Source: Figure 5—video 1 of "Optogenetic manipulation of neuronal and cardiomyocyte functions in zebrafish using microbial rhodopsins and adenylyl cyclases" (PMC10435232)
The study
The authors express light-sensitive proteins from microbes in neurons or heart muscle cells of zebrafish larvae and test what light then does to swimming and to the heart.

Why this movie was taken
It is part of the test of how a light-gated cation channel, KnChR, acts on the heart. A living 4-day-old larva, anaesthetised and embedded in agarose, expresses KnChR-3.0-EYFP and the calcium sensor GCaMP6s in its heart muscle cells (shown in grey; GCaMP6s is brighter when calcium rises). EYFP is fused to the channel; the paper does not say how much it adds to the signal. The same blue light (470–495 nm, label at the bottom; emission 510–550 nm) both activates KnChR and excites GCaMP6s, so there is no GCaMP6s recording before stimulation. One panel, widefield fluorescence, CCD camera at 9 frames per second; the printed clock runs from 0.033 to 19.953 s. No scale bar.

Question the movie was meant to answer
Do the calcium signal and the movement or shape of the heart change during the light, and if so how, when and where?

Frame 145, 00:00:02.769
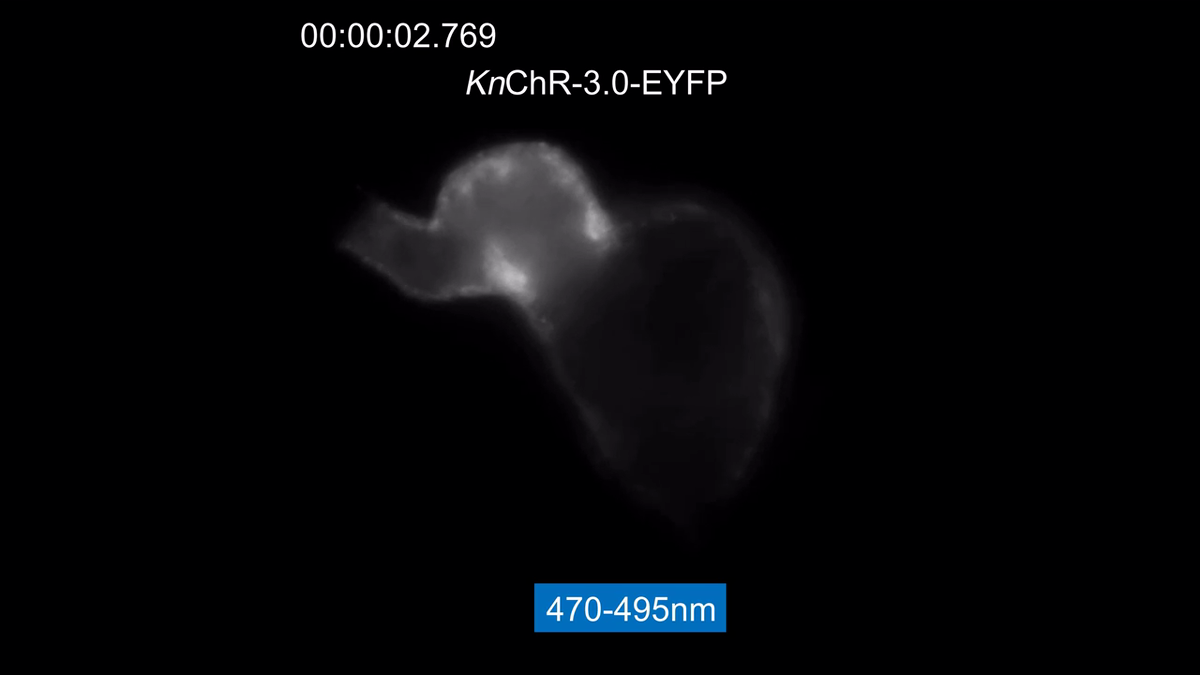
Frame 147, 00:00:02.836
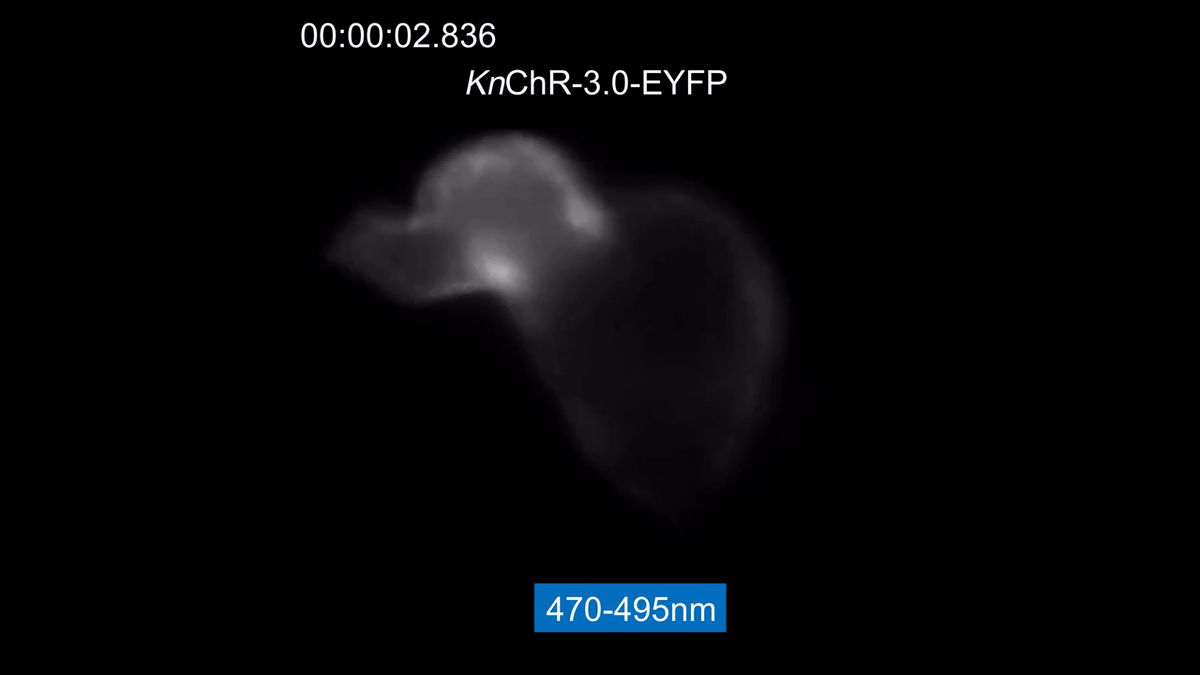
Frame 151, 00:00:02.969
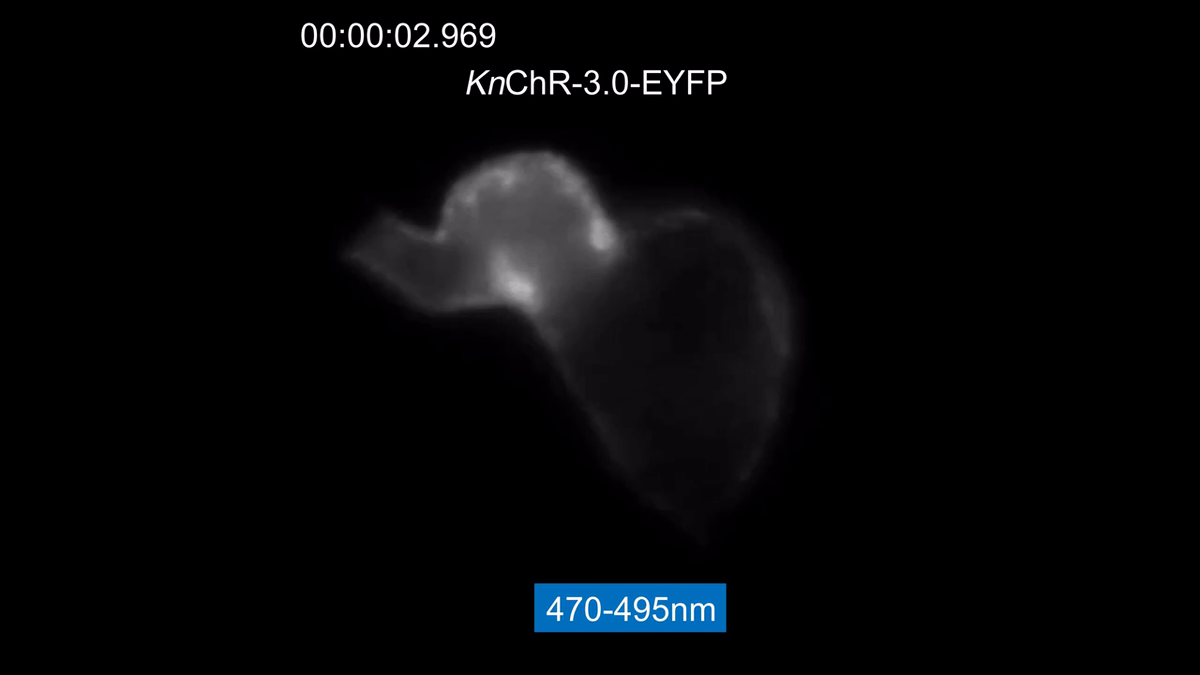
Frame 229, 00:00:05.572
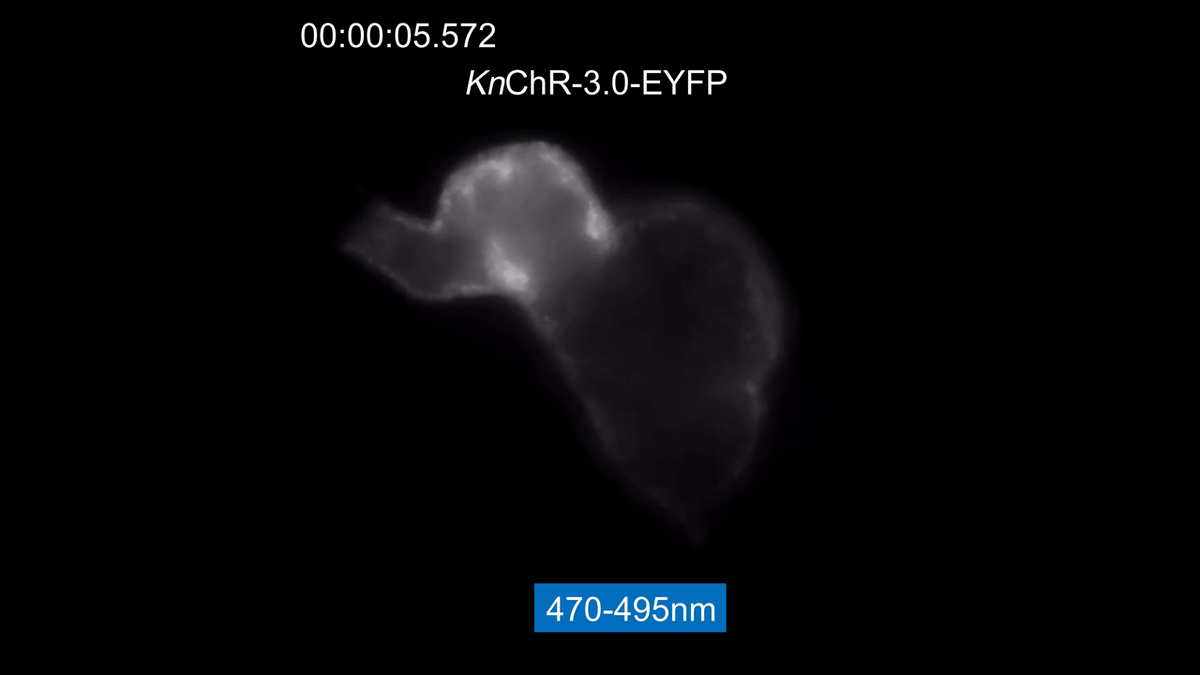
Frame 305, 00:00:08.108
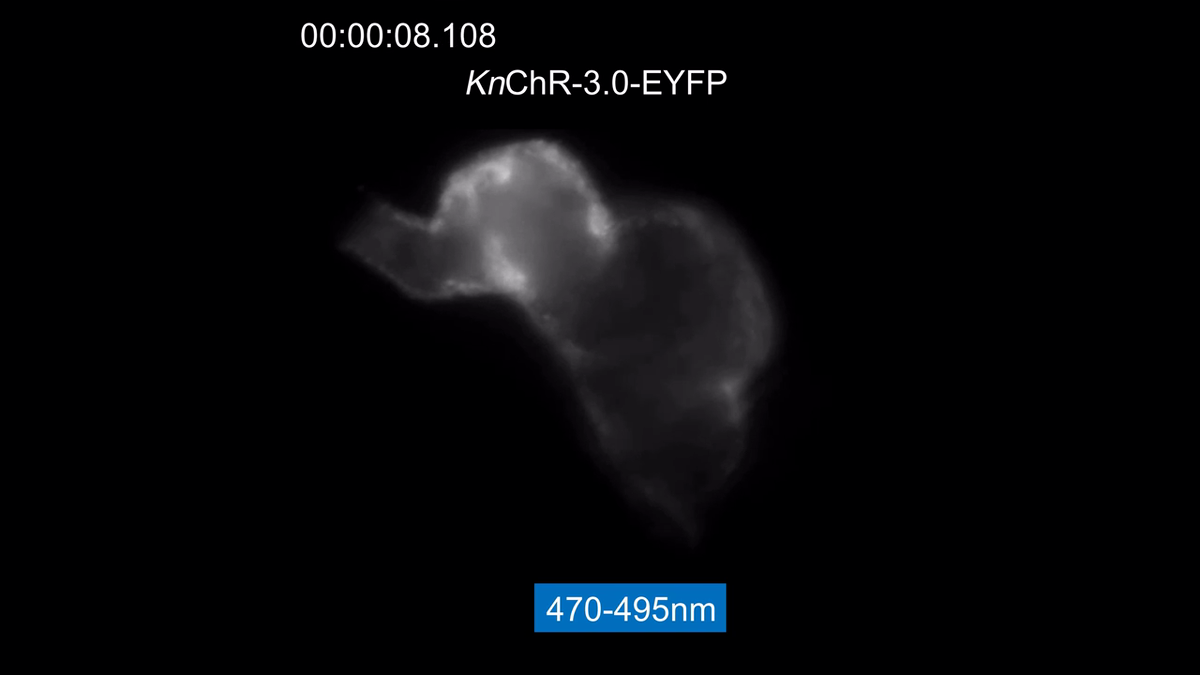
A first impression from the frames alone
Two-phase response: arrest in a relaxed, open shape, then seconds-delayed atrial tightening without any beat. Seen: both chambers stay wide open from about 0.6 to 2.8 s. The atrial outer wall then flattens and notches (about 4-5 s), the opposite wall indents, and the chamber narrows by nearly a fifth in total, without relaxing, until about 14-16 s. Established: sustained depolarisation can inactivate sodium and calcium channels and block beats, and KnChR passes some calcium. Inference: electrical block and mechanical tone are separate stages. Block is immediate, and calcium entry through KnChR, window calcium current or reversed sodium-calcium exchange later crosses the contraction threshold, first in the atrium. A simple 'depolarised and stopped' account does not predict this delay or the chamber order. Passive emptying of an unpumped atrium is the main rival.

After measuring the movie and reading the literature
Light-stopped heart stays open, then slowly narrows
In one fish larva whose heart carried a light-gated cation channel, the heart lay still and open for about two to three seconds of steady blue light, and its large thin-walled chamber then narrowed over about ten seconds without beating, probably because the muscle slowly tightened.

Untested first: no drug, voltage, pressure or second KnChR chamber movie was available, so cause rests on inference from one heart. The contour test also went against active shortening in the early part.

The small bright chamber with a neck is taken as the ventricle and outflow tract, and the large dim thin-walled one as the atrium (anatomical inference).

The sequence is real in 1 of 1 KnChR chamber movies. From 0.6 to about 2.3 s the walls are still and the atrium is wide. The movie is black before light, so the arrest itself is not filmed. Between 2.4 and 5 s most walls jump for single frames, probably body twitches. Narrowing starts within this interval, near 4 s, and continues smoothly afterwards. By 14 s the atrium has lost 26-44% of its width by level, more than the 'fifth' first reported. The outer wall does most of this, with a notch by 5.3 s.

Is the muscle tightening or the chamber draining? Through 6.6 s the outer contour keeps its length (490 to 497 px) while the chamber flattens, which fits slack folding as well as tightening. Later it shortens to 389 px, with the chord falling less. That favours contraction but could include elastic recoil. Under the same measure the stopped GtACR1 atrium widens steadily while its signal fades. It is one larva in another orientation, and GtACR1 can depolarise heart cells, so it is a contrast and not a clean control. Contraction remains more likely, about 65%.

With twitch frames removed, fluorescence is rising by 3.2 s in the atrium and 3.8 s in the ventricle. The early fall is shared by channel-free hearts, and KnChR traces lie above them within 1-2 s, so calcium may climb from the start. One slow accumulation with a force threshold is enough; separate mechanisms for block and tone are not shown. Atrium-first order is weak: the ventricular wall moves from about 8 s, but on the line measured both its walls shift together and the gap does not close.

The paper already says KnChR light caused contraction and GtACR1 relaxation, citing these movies, and raises depolarisation block. Its whole-heart calcium plot shows the fall and rise in 6 of 6 traces, this movie matching the strongest. Figure 5 supplement 1 covers only 100 ms pulses. Shape, delay and wall order were not found there. In engineered tissue, sustained cation current is known to stop beating. What remains new is a timed, one-heart description of a reported effect.

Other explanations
1. Passive emptying with folding and elastic recoil (about 25%). FOR: early narrowing at constant contour length, a notch, no beats; recoil can shorten a stretched wall. AGAINST: the stopped GtACR1 atrium does not empty but widens; signal rise accompanies the narrowing. The contrast is 1 larva in another orientation, starting from a different filling state, and GtACR1 can itself depolarise heart cells, so this does not exclude it.
2. Twitches squeeze or move the heart (about 5% as sole cause; may start the notch). FOR: the first 3-7% of narrowing falls at 2.4-5 s. AGAINST: most occurs from 5.4 to 14 s without large jumps.
3. Focus, haze or brightening shifts apparent edges (below 5%). FOR: haze contaminates half-maximum edges of the lower wall; late ridge picks inside the atrium are ragged. AGAINST: background-normalised kymographs show the same sweep.
4. Atrium tightens before ventricle as an active chamber difference (about 35%). FOR (1 heart): atrial wall leaves baseline near 4 s, ventricular outer wall near 8 s. AGAINST: at x about 520 both ventricular walls shift together by 43-50 px and the gap does not shrink (131 to 138 px), so much of the ventricular movement is translation; its contour shortens late (242 to 201 px) but its chord does too (160 to 149).

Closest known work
PMC10435232 (source, opened): nearest. Same heart; contraction, relaxation with GtACR1 and calcium traces already reported. Left as new: the timing and geometry (open 2-3 s, then slow, mostly outer-wall narrowing), in one heart.
PMC10730631 (opened, passages): engineered human heart tissue with BiPOLES; continuous red light (cation channel Chrimson) depolarises to -14 mV, gives depolarisation block and stops contraction. Same: sustained cation current stops beats. Differs: in vitro; no delayed slow contraction in the passages read.
PMC6304430 (opened, passages): GtACR1 depolarises heart cells and zebrafish hearts and blocks action potentials, with a short low-amplitude contraction at light onset. Differs: anion channel; no seconds-delayed contraction in the passages read.
PMC4758921 (opened, passages): fly larval hearts with ChR2.XXL in continuous blue light beat faster instead of stopping.
PMC7324573 (opened, passages): fly hearts paced with ReaChR and arrested with halorhodopsin; no contracture in the passages read.
Contracture from calcium loading is general muscle physiology (established knowledge, not tested here).

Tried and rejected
Steepest-gradient edges jumped between wall and haze. Half-maximum edges were usable for the outer wall only. Phase correlation locked at zero or gave implausible values; used only to show that frames jump. The ventricular ridge trace jumps about 18 px at 11.2 s, so only its onset is used. First scripts failed (checks partly, 19, 29). My first claim that the chord hardly changes and the contour shortens 17% rested on drifting landmarks (chord 289 to 319 to 281 px) and was replaced by the jittered measure. My first claim that collapse must keep contour length was too strong, since elastic recoil can shorten a wall. Late polar areas in the KnChR heart (after about 8 s) are not relied on, as ridge picks turn ragged. Signal minima at 2.8-3.0 s were twitch frames and were replaced. Atrial box brightness late includes wall moving into the box. Fig 4 movies do not show chamber shape. Searches found no paper with this sequence; they cover openly licensed titles and abstracts only.

